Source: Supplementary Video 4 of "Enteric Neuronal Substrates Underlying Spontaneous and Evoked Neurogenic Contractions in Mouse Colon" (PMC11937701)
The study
The authors image calcium in myenteric neurons of unparalysed, ex vivo whole mouse colon while tracking tissue movement, during spontaneous activity and after various stimuli.

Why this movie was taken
It tests brushing of the proximal (oral) mucosa; companion videos film the same neurons without stimulation and with distal brushing. The middle colon of a ChAT-GCaMP6f mouse is slit open and pinned flat, mucosa down. Cholinergic neurons express the calcium sensor GCaMP6f (greyscale, brighter when calcium rises). Single panel, widefield, 20x objective; oral is left, anal right. Per the methods, recordings last 2 min at 20 frames/s (the file has fewer frames), with 5 brush strokes over 5 s starting at 30 s, 25% into the video. The brushed region is outside the view. The caption does not mention motion stabilisation. No clock or scale bar is printed; the yellow bar below the image appears to be a progress bar.

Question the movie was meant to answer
Do cholinergic neuron calcium and tissue position change around proximal mucosal brushing, and if so when and in which cells?

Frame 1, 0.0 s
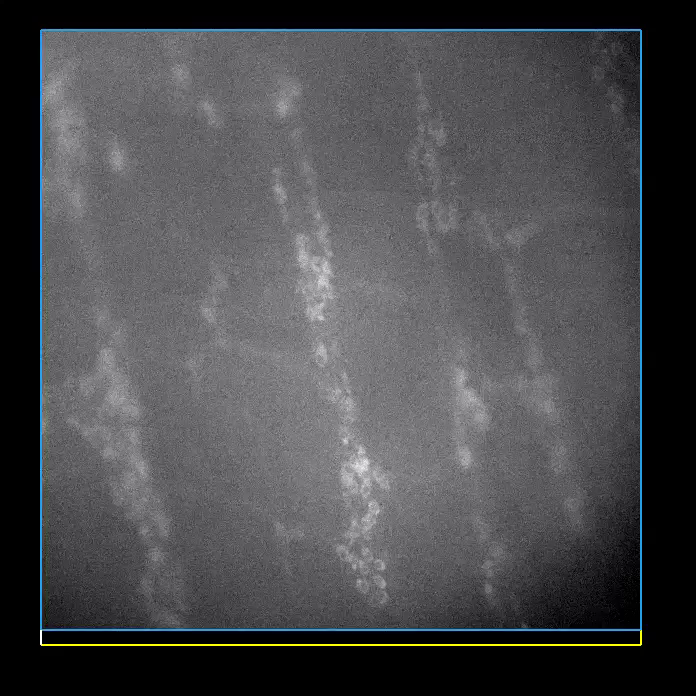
The myenteric plexus, the nerve network between the colon's circular and longitudinal muscle layers, is seen here through its cholinergic neurons. Their cell bodies cluster in elongated ganglia running around the gut's circumference, roughly perpendicular to the oral-anal axis, and faint strands that are probably nerve bundles cross between them. Many neurons in the central ganglia look like rings, as expected if GCaMP6f fills the cytoplasm but spares the nucleus.

From other work, this population includes excitatory motor neurons, which contract muscle by releasing acetylcholine, as well as interneurons and intrinsic sensory neurons. Most nitrergic inhibitory motor neurons lack ChAT, so they should be largely invisible. Brushing deforms the mucosa, can release serotonin from enterochromaffin cells, and excites sensory neurons. Because the brushed site is oral to this field, any evoked response must reach these neurons mainly through descending pathways. The muscle is not paralysed, so neuronal output can move the very tissue being filmed.

Brushing has not begun, so this is the unstimulated state. Some neurons are brighter than others, but one frame cannot separate higher calcium from stronger expression or sharper focus; the oral-side ganglion is blurred, probably because it lies at another depth. Contraction cannot be judged yet either.

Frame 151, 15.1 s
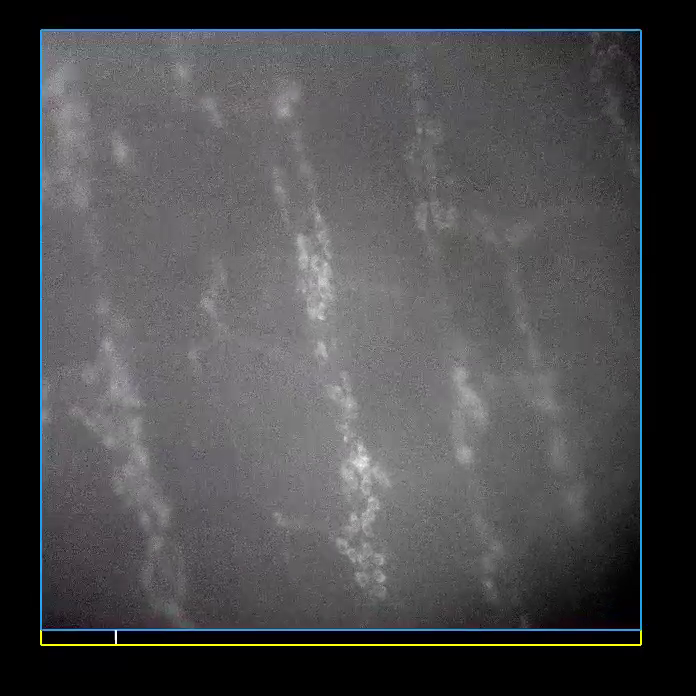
Before brushing, the colon's cholinergic network stays near rest: no ganglion shows a coordinated or sustained calcium rise. The central ganglion keeps its pattern of brighter and dimmer neurons, with the brightest cluster toward its lower end still standing out at 15.1 s, which fits stable differences in expression, focus or resting calcium. Weak or very brief single-cell transients could be missed.

The tissue itself ripples. The ganglia swing around the circumference about every 4 s, by roughly one cell body on the oral side and less toward the anal side, and return close to their starting position; each ganglion lengthens and shortens by about 1% in step. In mouse colon, submucosal interstitial cells of Cajal fire calcium transients at about 15 per minute and pace nearby muscle (PMC7806270), so these are probably myogenic ripples that need no neuronal firing.

Some oral-side neurons become more distinct at 7.5 s and again at 15.1 s while several anal-side ganglia look fainter by the end, so tilt or depth changes probably explain these brightness differences. This rhythmic motion is the baseline that any response to brushing must exceed.

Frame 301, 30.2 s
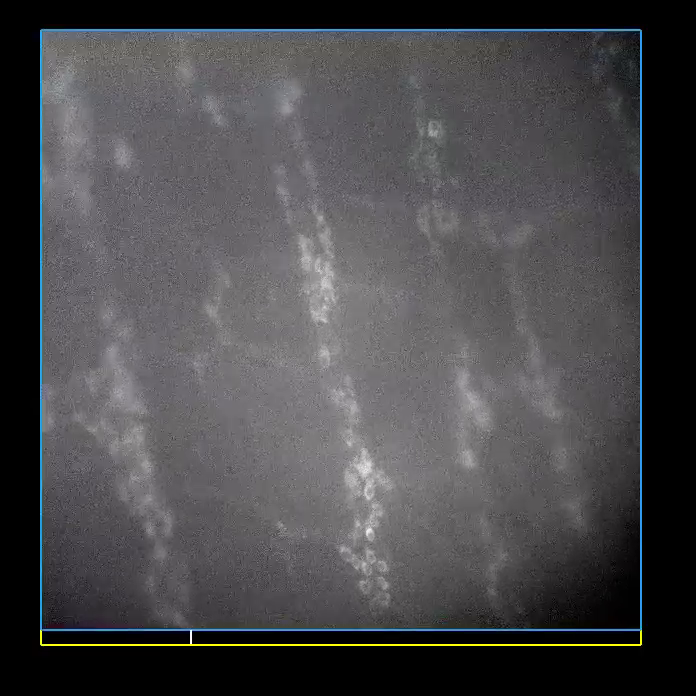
Single cholinergic neurons begin to fire before brushing is scheduled, in a network otherwise at rest. In the lower central ganglion one ring-shaped neuron brightens at about 26.5-27.3 s, dims by 27.6 s and brightens again near 28.4 s. By about 29.1 s one cell near the upper end of the ganglion anal to the central one stands out as a bright ring, and a second lower central neuron follows within a few tenths of a second; these are still bright at 30.2 s. Because adjacent cells stay dim, a focus change is an unlikely cause; calcium entry during firing fits better.

The first of these transients precedes the scheduled brush start by more than 3 s, so it is probably spontaneous. Those near 29 s could be spontaneous too, or an early descending response if brushing began slightly ahead of schedule, since its onset is not marked. Sparse firing of this kind shows that individual neurons can be active without recruiting their ganglia.

The tissue only ripples within its baseline range, so no contraction is evident yet.

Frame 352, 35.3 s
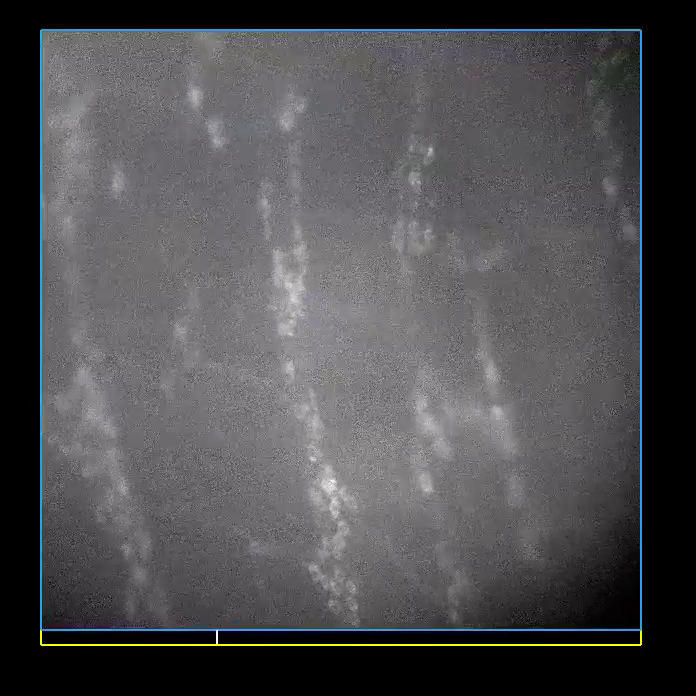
Cholinergic neurons are now recruited in a wider, still selective, group during the scheduled brushing, and the tissue moves only afterwards. By 31.0 s a neuron in the upper central ganglion brightens strongly; it peaks near 31.9 s and fades by 34.4 s. A ring-shaped neuron lower down stays bright to about 32.8 s, and a pair just oral to the central ganglion's upper end and cells in the far-anal ganglion also light up by 31.9 s. Strands linking the ganglia brighten too, which fits calcium entry as action potentials travel along axons. Because many neighbours change little and the tissue is nearly still, focus is an unlikely cause. When the study's companion movie brushes the distal mucosa instead, these neurons show no comparable rise, which strengthens the case for a descending response to proximal brushing; one trial of each still leaves room for spontaneous firing.

From about 34.3 s to 35.3 s the plexus shifts orally by one to two cell bodies and about one cell body around the circumference, beyond baseline. The anal ganglia move furthest, so the tissue shortens by about 2-3% along the gut. Longitudinal muscle contraction probably contributes, but pull from a contracting oral segment, or from the brush itself, could explain it. Blurring now makes calcium levels harder to judge.

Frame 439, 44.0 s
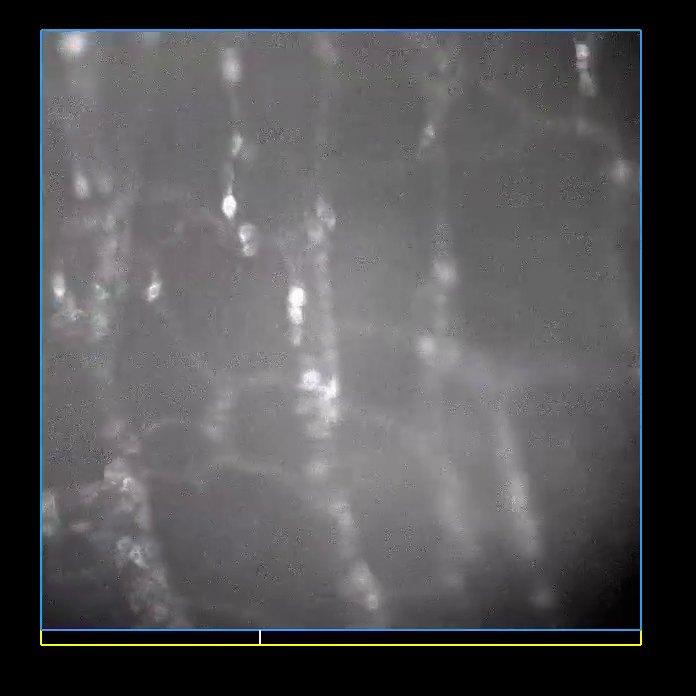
Many cholinergic neurons are now active together, in what is probably the start of a colonic motor complex, the neurogenic contraction that travels along the colon. After 35.3 s activity remained sparse: a cell just oral to the central ganglion was bright near 36-38 s, and one in the far anal ganglion from about 38 to 41 s. From about 42 s cells light up in the oral, central and anal ganglia, and by 44.0 s many are far brighter, as are some connecting strands. Sharply bright cells beside dim ones suggest calcium entry during firing, though focus now varies across the field.

The wall moved well before this burst. Between 35.4 and 36.8 s the plexus swung about three cell bodies around the circumference while the ganglia shortened by 4-5%, then regained that length by about 39 s. It kept drifting orally until about 40.5 s. The study's companion movie without stimulation shows a similar oral shift before its contraction, so brush pull is not needed to explain it. Ganglia were slightly stretched at 42.7 s; they then moved four to five cell bodies anally and around the circumference and shortened by about 8% by 44.0 s. Cells brighten just before this step, as expected if motor neurons drive muscle, but stretch could recruit more neurons.

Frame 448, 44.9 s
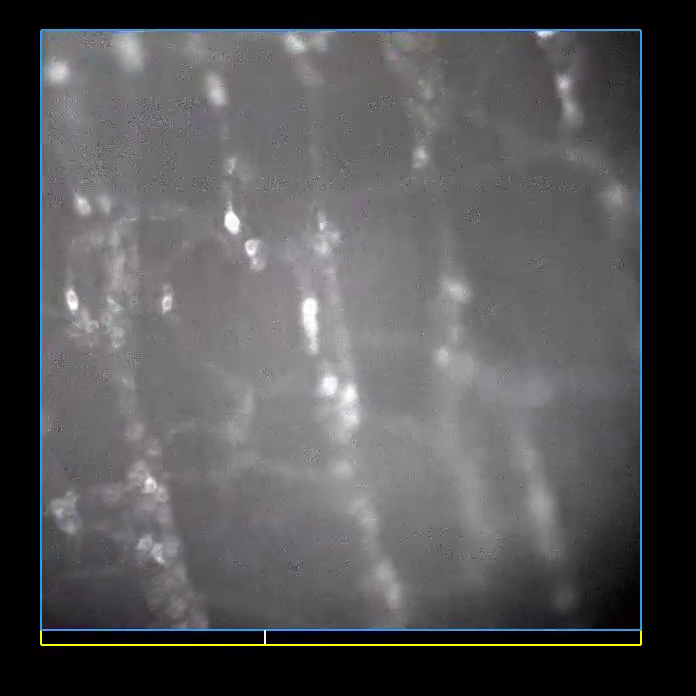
The gut wall keeps shortening around its circumference while many cholinergic neurons stay active, so circular muscle is probably contracting. Cells in the upper ganglia shift far along the circumference while those in the lower ganglia barely do, drawing them about 5-6% closer together. Spacing between ganglia along the gut hardly changes. Upper ganglia also move orally and lower ones anally, so the wall is sheared as well as carried along; uneven contraction against the pins could do this. Tissue tilt could mimic some shortening.

The brightest neurons in the oral and central ganglia stay bright throughout. GCaMP6f signals usually decay within a few hundred milliseconds after brief firing, so this suggests continued spiking, as expected if excitatory motor neurons sustain the contraction. A few ring-shaped neurons low in the oral ganglion grow brighter while a neighbour does not, so recruitment there is probably still under way, although sharper focus contributes.

This supports the proposed motor complex, but shows neither its travel direction nor whether brushing evoked it.

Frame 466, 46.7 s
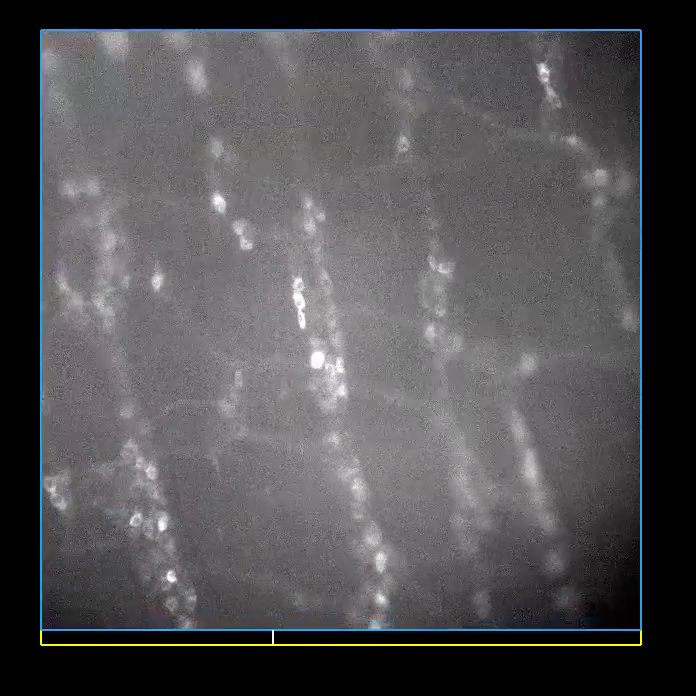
The contraction pauses late in this interval while cholinergic recruitment spreads to the lower oral ganglion. The ganglia hold almost still as a whole until about 45.5 s, yet their ends keep drawing together, by about 2-3% by 45.8 s. They then travel together back up the circumference by about two cell bodies and slightly orally, with little further shortening and a little more movement on the anal side. This fits continued circular muscle shortening followed by bodily transport, perhaps pull from muscle outside the field or a brief easing of tension.

Low in the oral ganglion, one cell of a tight trio and a small cell below it become intensely bright between about 45.6 and 46.2 s, while cells beside them change far less. Focus is improving there, but it should sharpen neighbours as well, so calcium is probably rising as these neurons join in. In the central ganglion a chain of intensely bright cells resolves into separate outlines without losing peak brightness, and the round neuron just below it grows brighter; the change in the chain fits sharper focus, not quieting. Continued recruitment agrees with excitatory drive that is still building after the first shortening.

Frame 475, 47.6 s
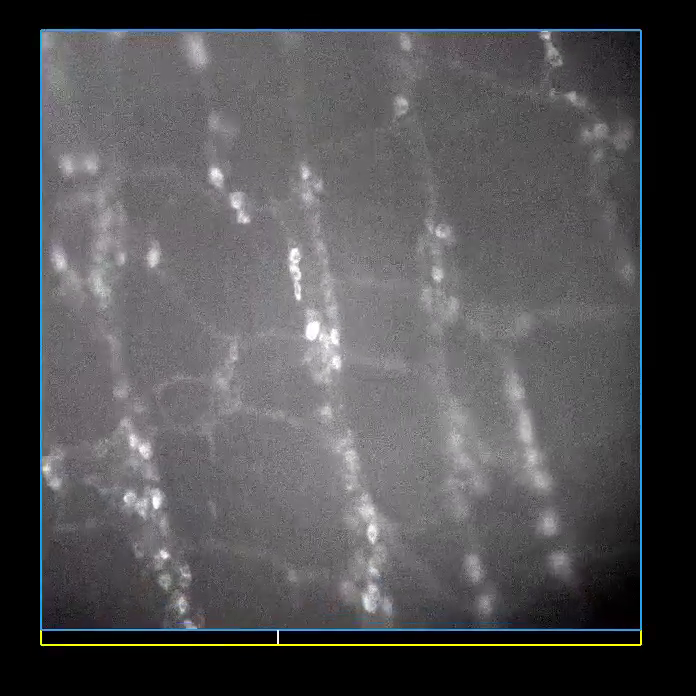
The wall is now being carried bodily around the circumference and sheared, rather than shortening further, while cholinergic firing probably continues in selected cells. All ganglia travel in the same direction, but the far anal ones move nearly twice as far as the oral ones. Spacing along each ganglion hardly changes, or lengthens slightly on the anal side, so the local circular shortening seen earlier has paused here. Circular muscle pulling harder anally, or beyond the field, could produce this gradient; uneven pinning could too. The movement slows after about 47.3 s.

In the central ganglion, the round neuron and the chain of rings above it stay bright despite the motion, as do the recently recruited cells low in the oral ganglion. In the ganglion just anal to the central one, one cell brightens from about 46.8 s while a close neighbour fades, suggesting selective recruitment, although focus is sharpening there as well. The network shows no uniform shutdown. The stronger anal displacement does not by itself establish that the contraction is propagating anally.

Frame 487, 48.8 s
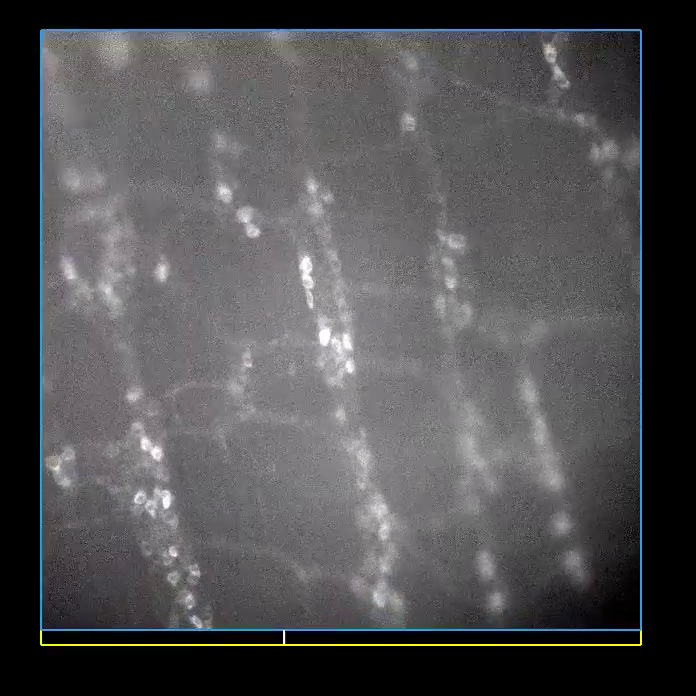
Circular muscle is probably shortening the wall again after its brief pause, while several cholinergic neurons keep firing. At first the plexus slides mainly anally, by less than one cell body up to about 48.2 s. From about 48.0 s, cells at the upper ends of the ganglia travel down the circumference while those at the lower ends hold still or edge slightly the other way, drawing them roughly 3-4% closer together. Ganglion spacing along the gut barely changes, so longitudinal shortening is not evident here. Focus also shifts unevenly, so tilt may contribute.

In the central ganglion, the round neuron and the chain above it stay bright, as do several lower oral cells, consistent with sustained excitatory drive. A ring-shaped neuron lower in the central ganglion fades after 48.0 s; its calcium may be falling, but its neighbours blur too. No clear new recruitment accompanies the renewed shortening, so ongoing motor output may be sufficient, or the pull may come from muscle outside the field.

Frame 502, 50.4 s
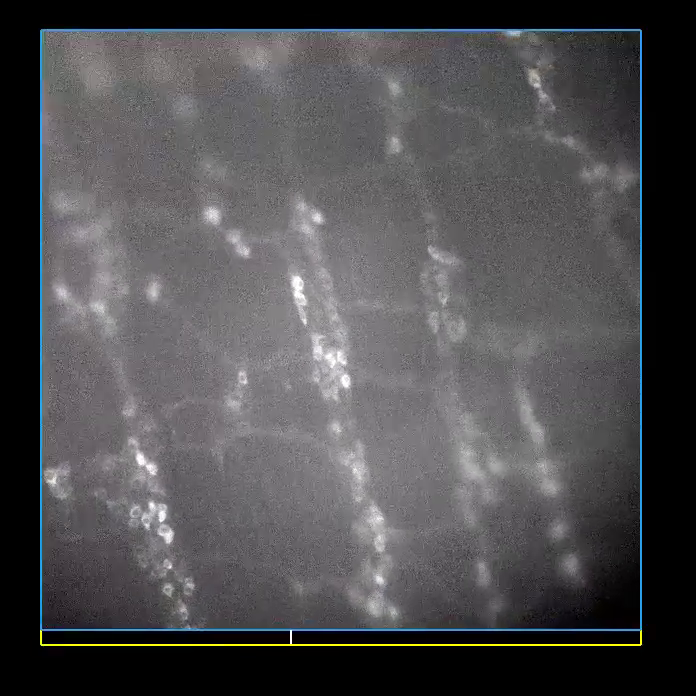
Circular muscle shortens the wall further while individual cholinergic neurons drop out of and join the active group. Cells at the upper ends of the ganglia travel much farther down the circumference than those at the lower ends, reducing their separation by roughly 2-3% in the oral and central ganglia and about 5% far anally. Spacing along the gut changes little. The movement is fastest around 49.0-49.6 s and slows after 49.8 s. Near the top of the ganglion anal to the central one, a ring-shaped neuron becomes a narrow oblique band, more deformation than the wall shortening explains, so local tilt or buckling probably adds to the effect.

In the central ganglion, the round neuron that had stayed bright since about 46.7 s fades from about 49.6 s. Its neighbours remain sharp and bright, so its calcium is probably falling. The chain above persists, while a cell near the ganglion's upper end and one low in the oral ganglion brighten. Such turnover could sustain motor drive without every neuron firing continuously. The stronger anal shortening still does not establish propagation.

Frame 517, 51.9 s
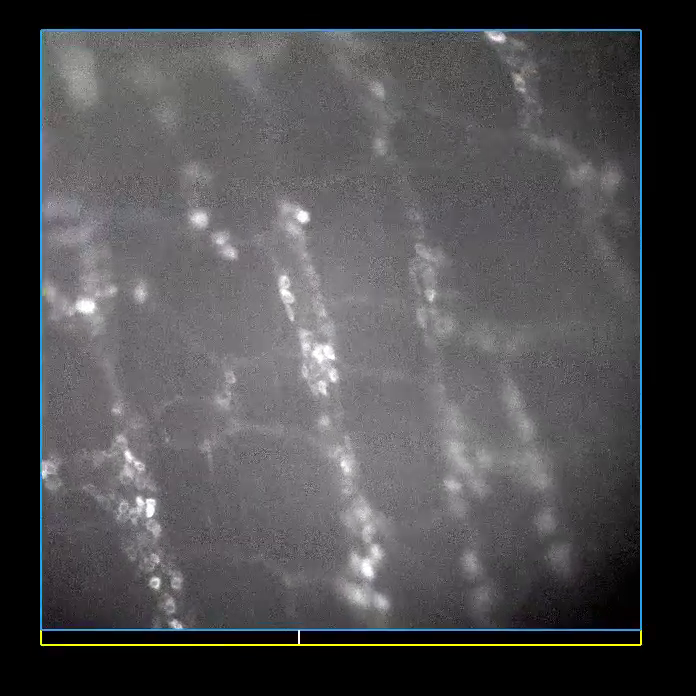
Circular muscle keeps shortening the wall while cholinergic firing passes between neurons rather than stopping. The lower ends of the ganglia edge away from the upper ends' side until about 51 s, then the plexus moves slightly back. Throughout, the ends draw together steadily by roughly 2%, about equally from oral to far anal, so the earlier anal bias has gone. The whole plexus also drifts orally by about one cell body, with little change in spacing along the gut. That suggests transport by pull from outside the field more than local longitudinal shortening.

Several neurons in the cluster below the central chain brighten from about 50.6 s and are brightest near 51.4 s. At that ganglion's lower end neurons brighten from about 50.9 s despite blur, and an upper oral neuron flares by about 51.1 s, so calcium is probably rising in all three places. The cell at the central ganglion's upper end stays intense. The chain, persistent until now, only begins to dim after 51.1 s, and a large ring-shaped neuron in the lower oral ganglion fades while a nearby pair stays intense. This supports turnover within a continuing motor drive, but shows no oral-to-anal order of recruitment.

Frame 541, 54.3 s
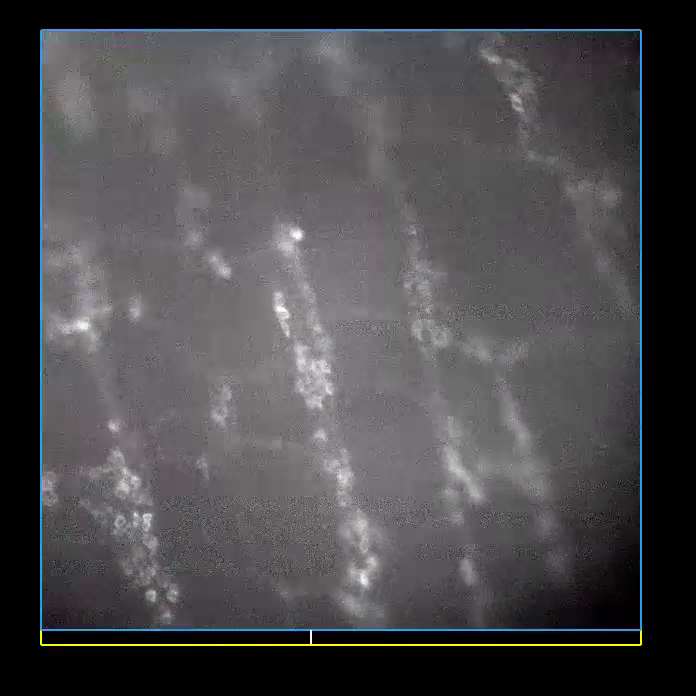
Cholinergic firing is probably easing in much of the active group, while the wall goes on shortening more slowly. Bodily movement nearly stops until about 52.7 s, but the ends of the ganglia keep drawing together through the pause. All ganglia then travel down the circumference and less than one cell body orally, still moving at 54.3 s. Over the interval the distance closes by roughly 2-3% orally and somewhat less in the central ganglion, more than half of it before 53 s. This fits slowing circular muscle contraction with bodily transport, though the upper anal ganglion blurs as lower anal parts sharpen, so tilt may contribute.

In the lower oral ganglion, the intense pair dims into open rings by about 53.5 s, and the brightest upper oral neuron follows by 53.9-54.3 s. The central chain and bright cells in the cluster below it also fade, while the neuron at that ganglion's upper end stays bright. Blur may exaggerate some fading, but the pair remains resolved, favouring falling calcium. Shortening that continues as activity wanes could reflect the remaining neurons, lingering muscle tension or pull from beyond the field; the motor complex has not clearly ended.

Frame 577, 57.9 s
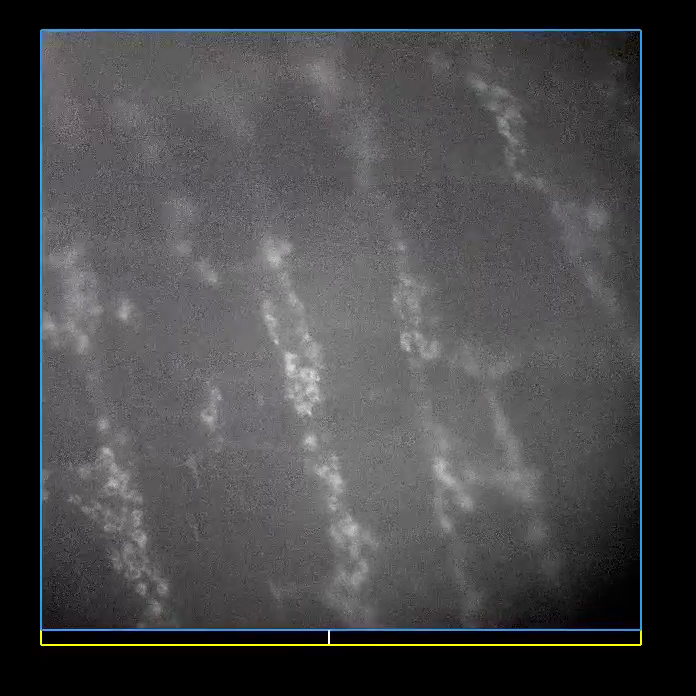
The burst of cholinergic firing is winding down across most of the field, yet the wall goes on shortening and nears its shortest. The bright upper oral neuron loses most of its signal by about 55.5 s, and the neuron at the central ganglion's upper end, which had outlasted its neighbours, falls to baseline by about the same time. Intense cells low in the central ganglion and the chain higher up also dim. No new neuron flares. Rings in the central cluster stay resolved and moderately bright, so blur alone does not explain this; falling calcium as firing slows fits better.

The ends of all ganglia draw another 3-4% closer, leaving the upper half of the central ganglion about a quarter shorter than at rest. Between 54.9 and 56.9 s the oral ganglion slides back up the circumference by about one cell body while the far anal one barely shifts; because shortening continues, this is probably pull from outside the field rather than relaxation. After 57.3 s all ganglia move down again. Residual muscle tension, slow calcium clearance in muscle or noncholinergic excitation could sustain this late contraction without a fresh volley of the neurons seen here.

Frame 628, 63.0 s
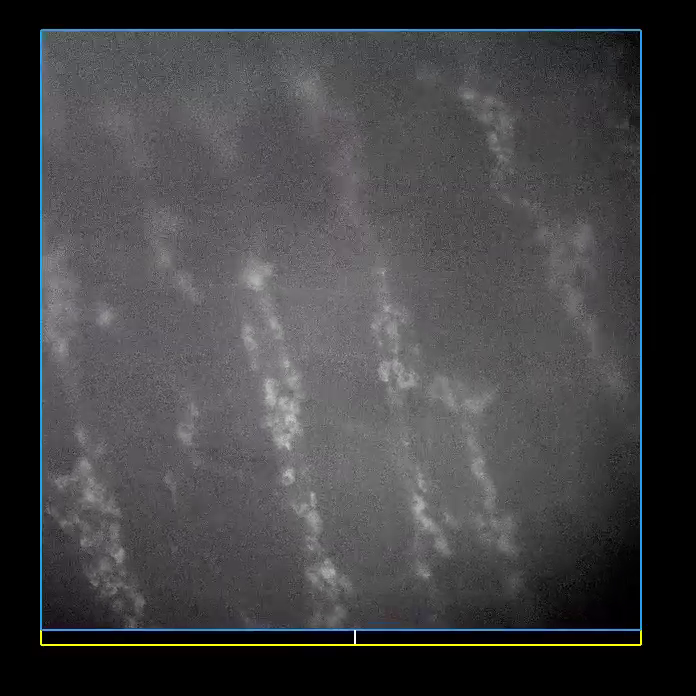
Circular muscle begins to relax, as cholinergic firing stays low apart from one brief, selective event. The wall stays at its shortest until about 59.4 s. Between then and about 61.3 s the lower and upper ends of the oral, central and anal ganglia separate by roughly 4-7%; by 63.0 s about 2% of that is lost again, leaving a net gain of 5-7% in the central and anal ganglia and only about 2% orally. The plexus moves down the circumference until 59.6 s, then swings back, with upper cells recoiling farther than lower ones. From 61.3 s it travels down again by about two cell bodies while drifting orally throughout. That last movement looks like bodily transport, perhaps pull from muscle outside the field or a myogenic ripple. Tilt could mimic some lengthening.

One lower central neuron brightens from 58.7 s, flares at 59.6 s and fades by 60.5 s, while most neighbours change little, so this is probably a calcium transient from a short spike burst. No wider recruitment follows. Sharper rings and the clearer anal strand at 63.0 s more likely reflect focus. The motor complex seems to be ending locally.

